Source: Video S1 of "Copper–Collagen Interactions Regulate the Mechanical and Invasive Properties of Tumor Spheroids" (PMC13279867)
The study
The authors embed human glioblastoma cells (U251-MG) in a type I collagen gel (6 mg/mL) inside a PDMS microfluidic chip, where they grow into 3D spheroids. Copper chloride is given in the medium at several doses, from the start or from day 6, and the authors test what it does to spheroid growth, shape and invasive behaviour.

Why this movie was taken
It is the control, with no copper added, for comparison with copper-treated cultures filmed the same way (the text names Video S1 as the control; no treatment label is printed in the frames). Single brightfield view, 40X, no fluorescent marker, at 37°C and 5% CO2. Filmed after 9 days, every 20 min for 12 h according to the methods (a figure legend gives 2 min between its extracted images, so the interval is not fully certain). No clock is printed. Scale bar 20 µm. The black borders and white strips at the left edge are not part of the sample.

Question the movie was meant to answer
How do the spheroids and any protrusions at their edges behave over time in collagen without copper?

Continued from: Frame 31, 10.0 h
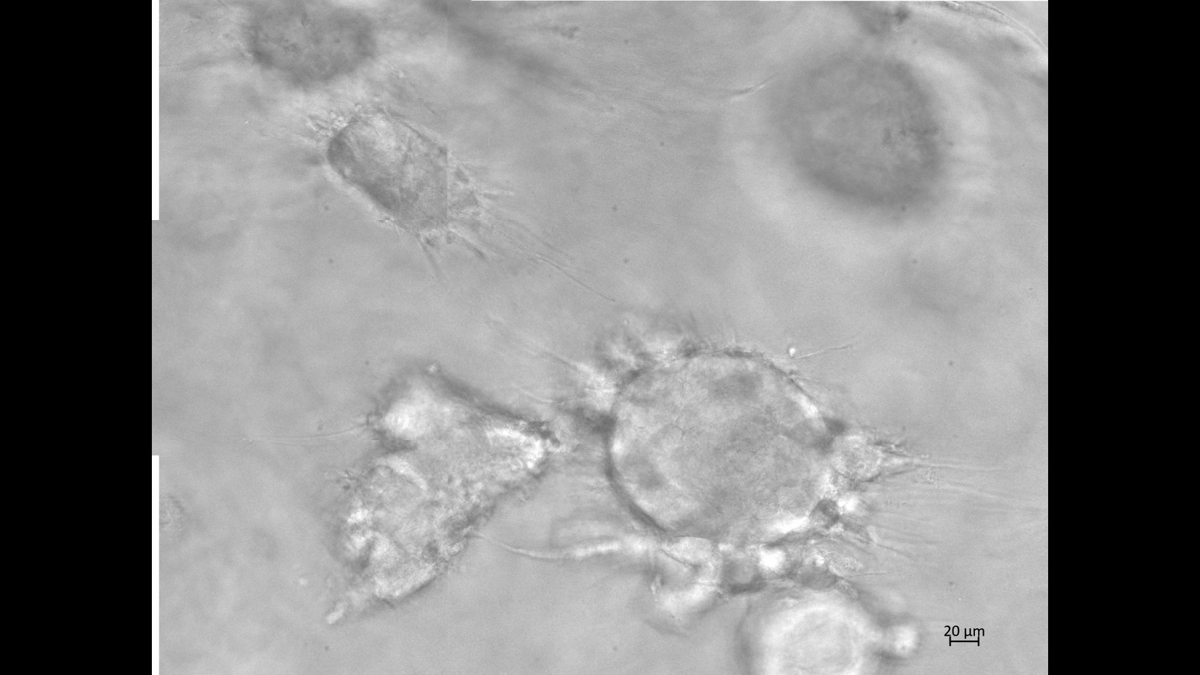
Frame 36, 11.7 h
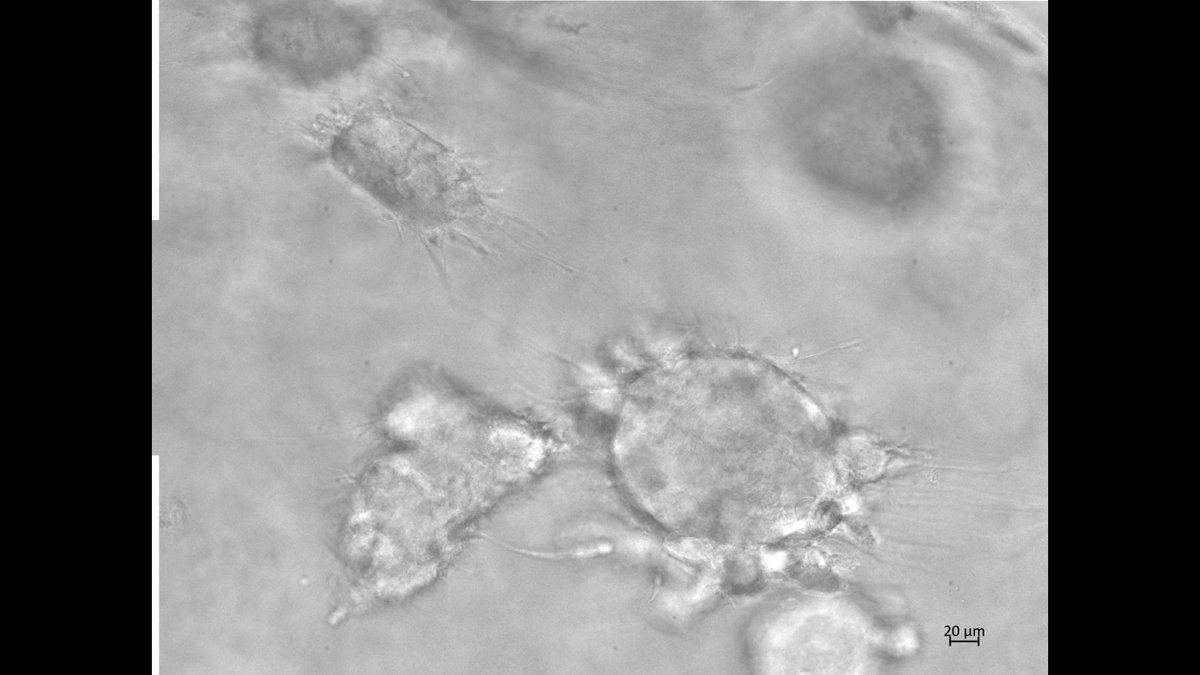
The two in-focus spheroids are exchanging one link for another. The old inter-spheroid strand lets go of the large spheroid: its dark tip moves about 35 µm back toward the smaller spheroid, roughly 20 µm per hour. Collagen would not be expected to retreat behind a compact tip, so this part of the strand is probably a process of the smaller spheroid, released at its far end and reeled in. A faint line remains along its former path. Meanwhile a thin process from the large spheroid's neighbouring flank extends by about 30 µm and, by 11.0 h, comes close to the fine process on the smaller spheroid's lower side. Whether they touch is unclear, because an image seam lies at the meeting point. Crossing along nearly parallel paths would fit guidance by aligned fibres, or simply chance.

The upper-flank filament adds only about 5 µm and looks thicker, possibly doubled. The parallel lines beyond the pointed lobe persist and strengthen. The thick process facing the granular mass now shows a bright, blunt end and a gap before the large spheroid; it meets the granular mass at its other end, so it may belong to that mass. Detachment or focus could explain the gap.

After nearly 12 h, the spheroids remain cohesive and no cell has visibly left.

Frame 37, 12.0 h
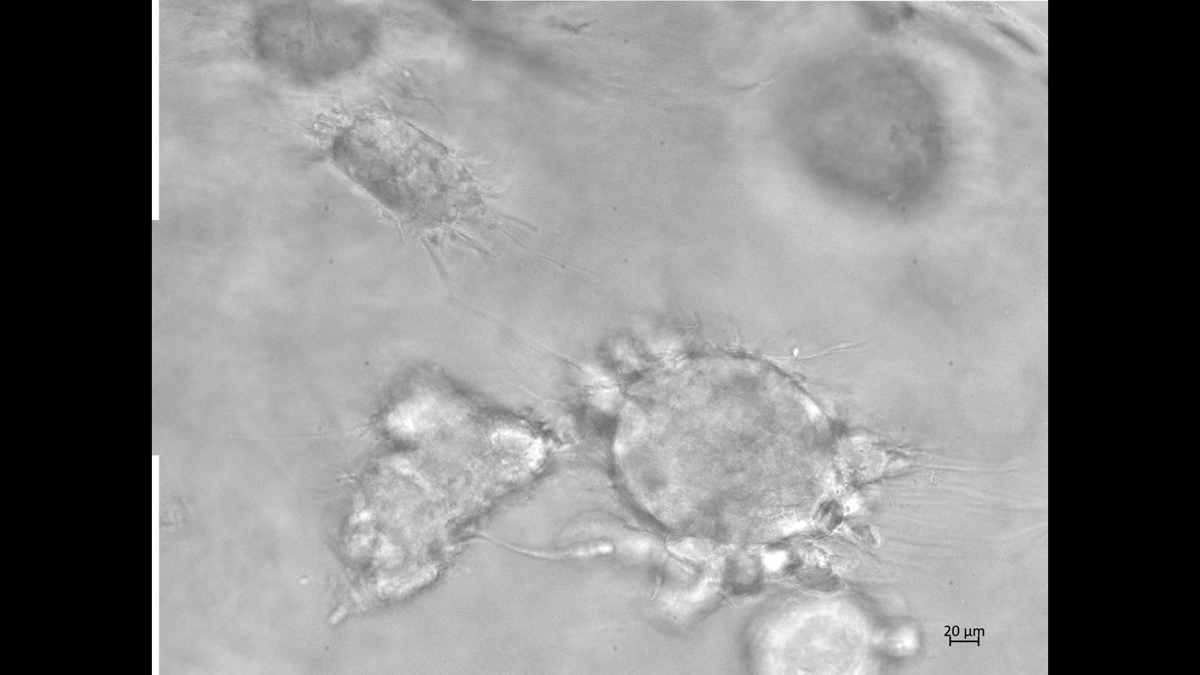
The large spheroid ends the movie much as it was 20 minutes earlier: cohesive, anchored and still probing. Its upper-flank filament reaches perhaps 5-8 µm past its last position and now tapers to a thin tip, with a slight swelling along the shaft. This fits slow actin-driven growth, and the apparent doubling was not clearly lasting. The short, pointed process beneath the spheroid is unchanged.

The old inter-spheroid strand keeps withdrawing, its dark swelling now about 6 µm closer to the smaller spheroid, with only a faint line beyond it. The newer thin process from the large spheroid still spans most of the gap, ending close to the smaller spheroid's lower process. The smaller spheroid's fan has one tip that ends a few micrometres closer to its body, while its neighbours hold. The blunt process joined to the granular mass does not move.

Over 12 h without copper, processes turned over on standing bodies, some drawing in completely while others grew for hours. No cell visibly left, though slower or out-of-plane invasion cannot be excluded.

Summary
Glioblastoma cells in this system stay together through cell-cell adhesion, while cells at the margin probe the collagen with processes. Actin assembly, integrin adhesion and actomyosin traction probably drive this, although none is labelled. Until about 2 h the large spheroid extended some processes and withdrew others: one lower process gained about 35 µm in 1.3 h, then fell back, and a pointed lobe formed and persisted. Withdrawal dominated from about 2 to 7 h. The long lower process shortened almost without pause, by about 35 µm at 5.0 h and 80 µm at 10.0 h, when only a stump remained. From about 7 h new outgrowth took over elsewhere: an extension from the granular mass reached some 60 µm by 8.3 h and kept growing, a filament grew from the large spheroid's upper flank, and parallel lines appeared beyond the lobe. The link between the two in-focus spheroids changed from about 10 h, when the old strand's tip withdrew and a new process crossed most of the gap. The bodies kept their size and position, and no cell visibly left.

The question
Without copper, the spheroids remain compact and anchored while their edge processes extend, retract and sometimes persist for hours, with no visible invasion over 12 h. The movie answers this partly. Body stability is clear from comparing 0.0 and 12.0 h. Retraction of the long lower process is best shown at 0.0, 5.0 and 10.0 h, and growth by the granular mass's outer extension at 6.7, 8.3 and 10.0 h. Net protrusion change is unresolved because focus drifts through a single plane. One field of nine-day-old spheroids cannot show earlier behaviour or copper's effect, and the uncertain interval limits any rates. At 20 min per frame, the 7-20 µm per hour seen here is at or below the 21-25 µm per hour reported for long protrusions of breast cancer spheroids [PMC10605924].

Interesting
1. Parallel lines spread outward from the pointed lobe from about 6 h and strengthen to the end. They may be collagen pulled into tracks that could guide invasion, or fine processes growing side by side. Debris just beyond the lobe stays within a few micrometres, so no strong inward pull shows there. Confidence is moderate for the alignment, low for the cause. Membrane labelling with collagen reflection imaging and bead-based traction mapping, with and without myosin inhibition, would separate these.

2. The inter-spheroid strand was apparently shared. A thick process withdrew toward the large spheroid from about 1.3 h, and hours later another tip withdrew toward the smaller one along nearly the same path. A common fibre track or a pair of overlapping processes could explain this. Confidence is high for the withdrawals, low for the track. Labelling each spheroid in a different colour, with collagen reflection, would test it.

3. The thick process joined to the granular mass outlasts finer neighbours, but by 12.0 h it ends bluntly before the large spheroid. It could be a microtubule-supported tether, perhaps like the tumour microtubes of gliomas, which can last for days [PMC9277150], that has partly detached. Confidence is low. Live actin and tubulin labels, plus laser cutting to test tension, would help.

